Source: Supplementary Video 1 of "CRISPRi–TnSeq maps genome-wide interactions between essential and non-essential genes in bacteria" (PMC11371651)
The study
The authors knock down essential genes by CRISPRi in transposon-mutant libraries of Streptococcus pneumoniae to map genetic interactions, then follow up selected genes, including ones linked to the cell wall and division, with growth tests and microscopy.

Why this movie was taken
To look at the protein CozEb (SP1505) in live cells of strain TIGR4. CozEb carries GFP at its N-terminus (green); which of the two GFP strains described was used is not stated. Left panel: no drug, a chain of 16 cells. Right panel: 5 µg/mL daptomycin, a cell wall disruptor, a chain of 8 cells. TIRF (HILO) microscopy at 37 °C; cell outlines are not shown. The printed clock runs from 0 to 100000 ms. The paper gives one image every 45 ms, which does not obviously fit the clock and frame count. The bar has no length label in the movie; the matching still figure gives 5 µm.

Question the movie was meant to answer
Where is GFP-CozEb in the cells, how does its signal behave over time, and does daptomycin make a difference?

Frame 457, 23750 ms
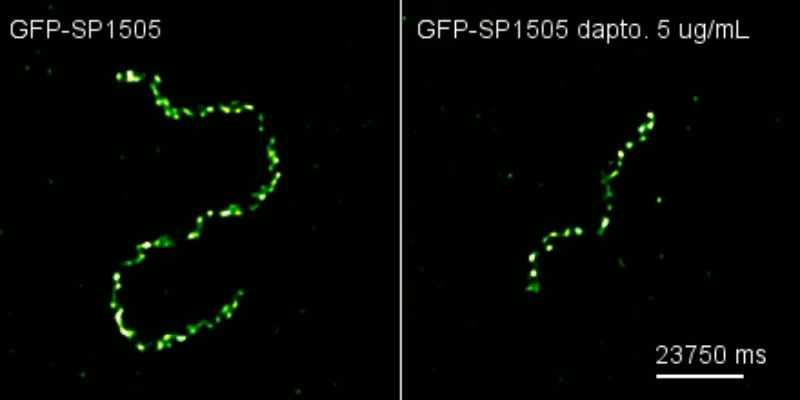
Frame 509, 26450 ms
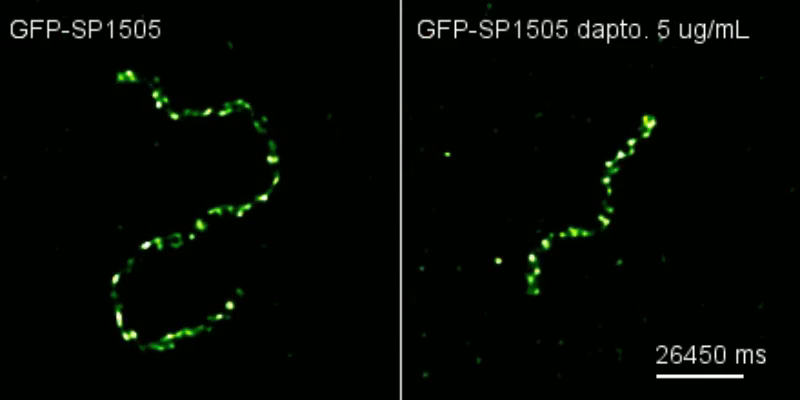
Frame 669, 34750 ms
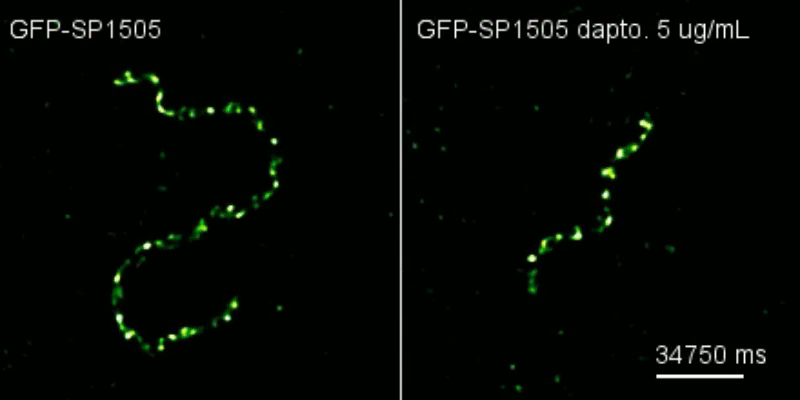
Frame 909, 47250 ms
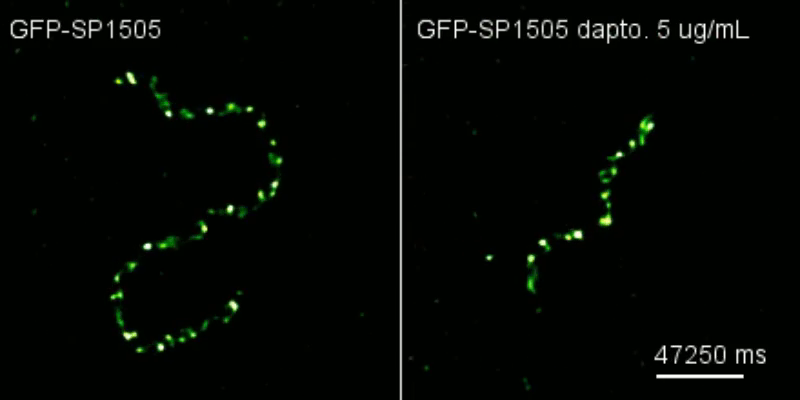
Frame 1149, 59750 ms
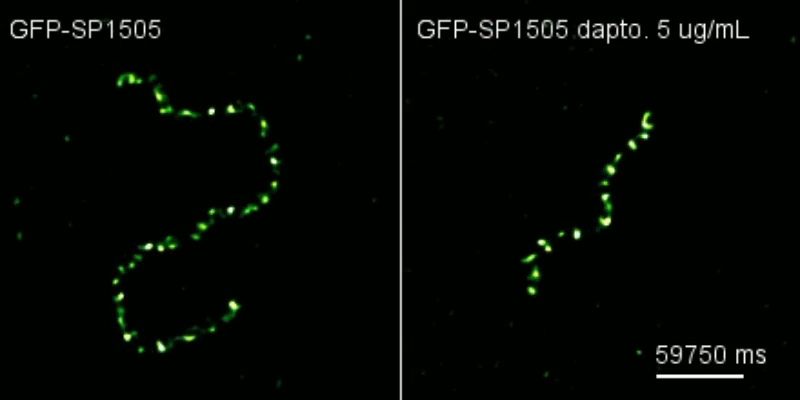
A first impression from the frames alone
GFP-CozEb goes from mostly reshuffling foci to a nearly fixed array within one minute. In the frames, most foci change between views before about 20 s. By about 50 s most of the bright signal returns at the same places, and it stays there to the end. The background describes no such change. Falling signal and rising noise should make the pattern look less stable, yet it becomes more stable. Inference: if illumination reaches only part of each cell, mobile protein is refilled from unlit membrane and fixed protein should bleach first. Simple loss of the mobile pool is then not the obvious explanation, and capture of CozEb at sites, or continued supply to them, deserves a test. If the beam lights the whole cell, or contrast is rescaled, dim mobile protein could just drop below display level.

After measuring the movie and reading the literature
CozEb glow settles onto fixed spots during filming
In two bacterial chains filmed with continuous laser light, one with and one without daptomycin, the glow of the cell-wall helper protein CozEb changes within about a minute from spots that reshuffle over the cell membrane to spots that stay at fixed places roughly 1 µm apart; whether protein is really captured there, or mobile protein just fades first, cannot be told from this processed video.

What cannot be tested comes first. Only a processed, rescaled video exists, one chain per condition, so raw intensity, light dose and exchange at sites are out of reach. The change in pattern is seen; its cause is not.

CozEb is a membrane protein found in a complex with CozEa and the wall synthase PBP1a. The source paper says it is mostly septal early in division, then seems to move rapidly along the membrane. The first reader saw that the moving spots become a nearly fixed array. That holds in 2 of 2 chains and in 18 of 21 two-micrometre stretches. Three untreated stretches do not follow. The static share of the pattern rises from about 0.5 without drug and 0.38 with daptomycin to about 0.8, with midpoints near 36 and 25 s. Late foci lie about 1 µm apart, which suggests septa or junctions; no outlines are shown, so this is inference. Width and spot size stay steady. A held-out test shows that choosing sites late does not create the effect.

Two explanations remain. In the first, mobile protein fades faster and unmasks a slow pool. Early averages show membrane outlines and late ones mainly foci. Over the whole switch no site, 0 of 39, rises more than the background gain. Simulated faster loss of mobile signal gives the effect in 20 of 20 runs, equal loss in none. But unequal loss has no demonstrated cause.

In the second, protein is gathered at the sites. Late sites match early peaks no better than chance, 13 of 28 and 4 of 12, although the untreated early profile does resemble the late one (r=0.40, null 0.22). From frame 481 on, 8 of 27 and 11 of 12 sites rise more than the background does. The background rises before the pattern switches. Three of 39 sites brighten abruptly and stay bright, which smooth null traces almost never do. These measurements count against pure unmasking, but the background proxy is crude. I put unmasking at 45% and capture near 30%.

The paper does not report the change; its still image, at 21.6 s, precedes most of it, and other figures and supplement pages viewed do not show it. The nearest known case is pneumococcal StkP, with a fixed septal pool and a fast diffuse one; S. aureus CozE proteins move rapidly. What is left as new is a CozEb pattern that changes within one movie. Raw data, a lower dose and a dark delay would decide.

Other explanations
1. Real capture or gathering of CozEb at sites during filming, perhaps from light damage or altered membrane (about 30%). FOR: points a to d above; upward steps at site 431 (26 s, 63 to 87) and site 389 (45 s, 17 to 46) without drug and site 56 (29 s, 35 to 58) with daptomycin, with whole-chain brightness nearly flat, rare in a smooth-plus-AR(1) null (0-0.3% of trials). One common time course explains only 31% and 53% of profile variance, though registration error adds to the rest. Blue light arrests bacterial growth within minutes in other species. AGAINST: only 3 of 39 sites step up, 1 steps down; no net gain over the whole switch (0 of 39); processed data.
2. Display or filter alone, with equal loss (about 10%). FOR: black background, flat brightness; processing only named as FIJI. AGAINST: equal loss with linear, squared or thresholded display gave no rise in 0 of 20 runs each. These are simple filters; the real one is unknown.
3. Slow axial focus change (about 10%). FOR: early outlines to late foci could follow a change of plane. AGAINST: chain width and spot size are steady. A small shift is not excluded.
4. Daptomycin effect (under 5%): present without drug. One chain each cannot compare timing.

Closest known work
Nearest: PMC6386697 (opened). In S. pneumoniae by TIRF, StkP sits in mature septal rings without apparent fluctuation while also moving rapidly and diffusively over whole cells; MapZ molecules stay static 60 to over 100 s. Same: fixed and mobile pools of division-linked proteins in this species. Left as new: CozEb, and a pattern that changes within one movie.
PMC11237490 (opened): S. aureus CozEa-GFP and CozEb-GFP are spotty, move rapidly, no septal enrichment; it also describes pneumococcal CozEb as similarly spotty without septal enrichment. Same as the early frames; no later fixed array in the passages read.
PMC7593971 (opened): CozEb is in a complex with CozEa and midcell PBP1a; a possible anchor, no dynamics in the passages read.
PMC12153297 (opened): B. subtilis basal bodies become immobile as they assemble, not under the laser.
PMC4276291 (opened): mobile GFP membrane clusters in E. coli, seen at low expression and lost in even signal at high expression.
PMC7193368 (opened): blue light arrests bacterial growth; bears only on the light-damage rival.

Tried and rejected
- Equal loss of both pools, with linear, squared or thresholded display, or with countable mobile molecules: no rise in static fraction in any of 20 runs per case. Toy models only.
- Large defocus, bright-limit clipping and repeated frames: not supported.
- Site selection as the whole cause: odd/even held-out test still shows the late gain.
- 'Sites already fixed at the start, only hidden': not demonstrated; late sites match early peaks no better than chance (13 of 28, 4 of 12), although the untreated profile correlation (0.40) exceeds its null.
- A single synchronous switch: 31% and 53% of variance only.
- Step-like onset as the rule: 3 up and 1 down of 39 in the full search; 3 up in a coarser search.
- My first statement that no gain at sites is needed holds for the whole switch (0 of 39) but not from frame 481 on (8 of 27; 11 of 12), so the capture rival was raised.
- Late daptomycin dip as renewed mobility: coincides with chain movement.
- The background-speck proxy is nonlinear and floored by compression; direction only.

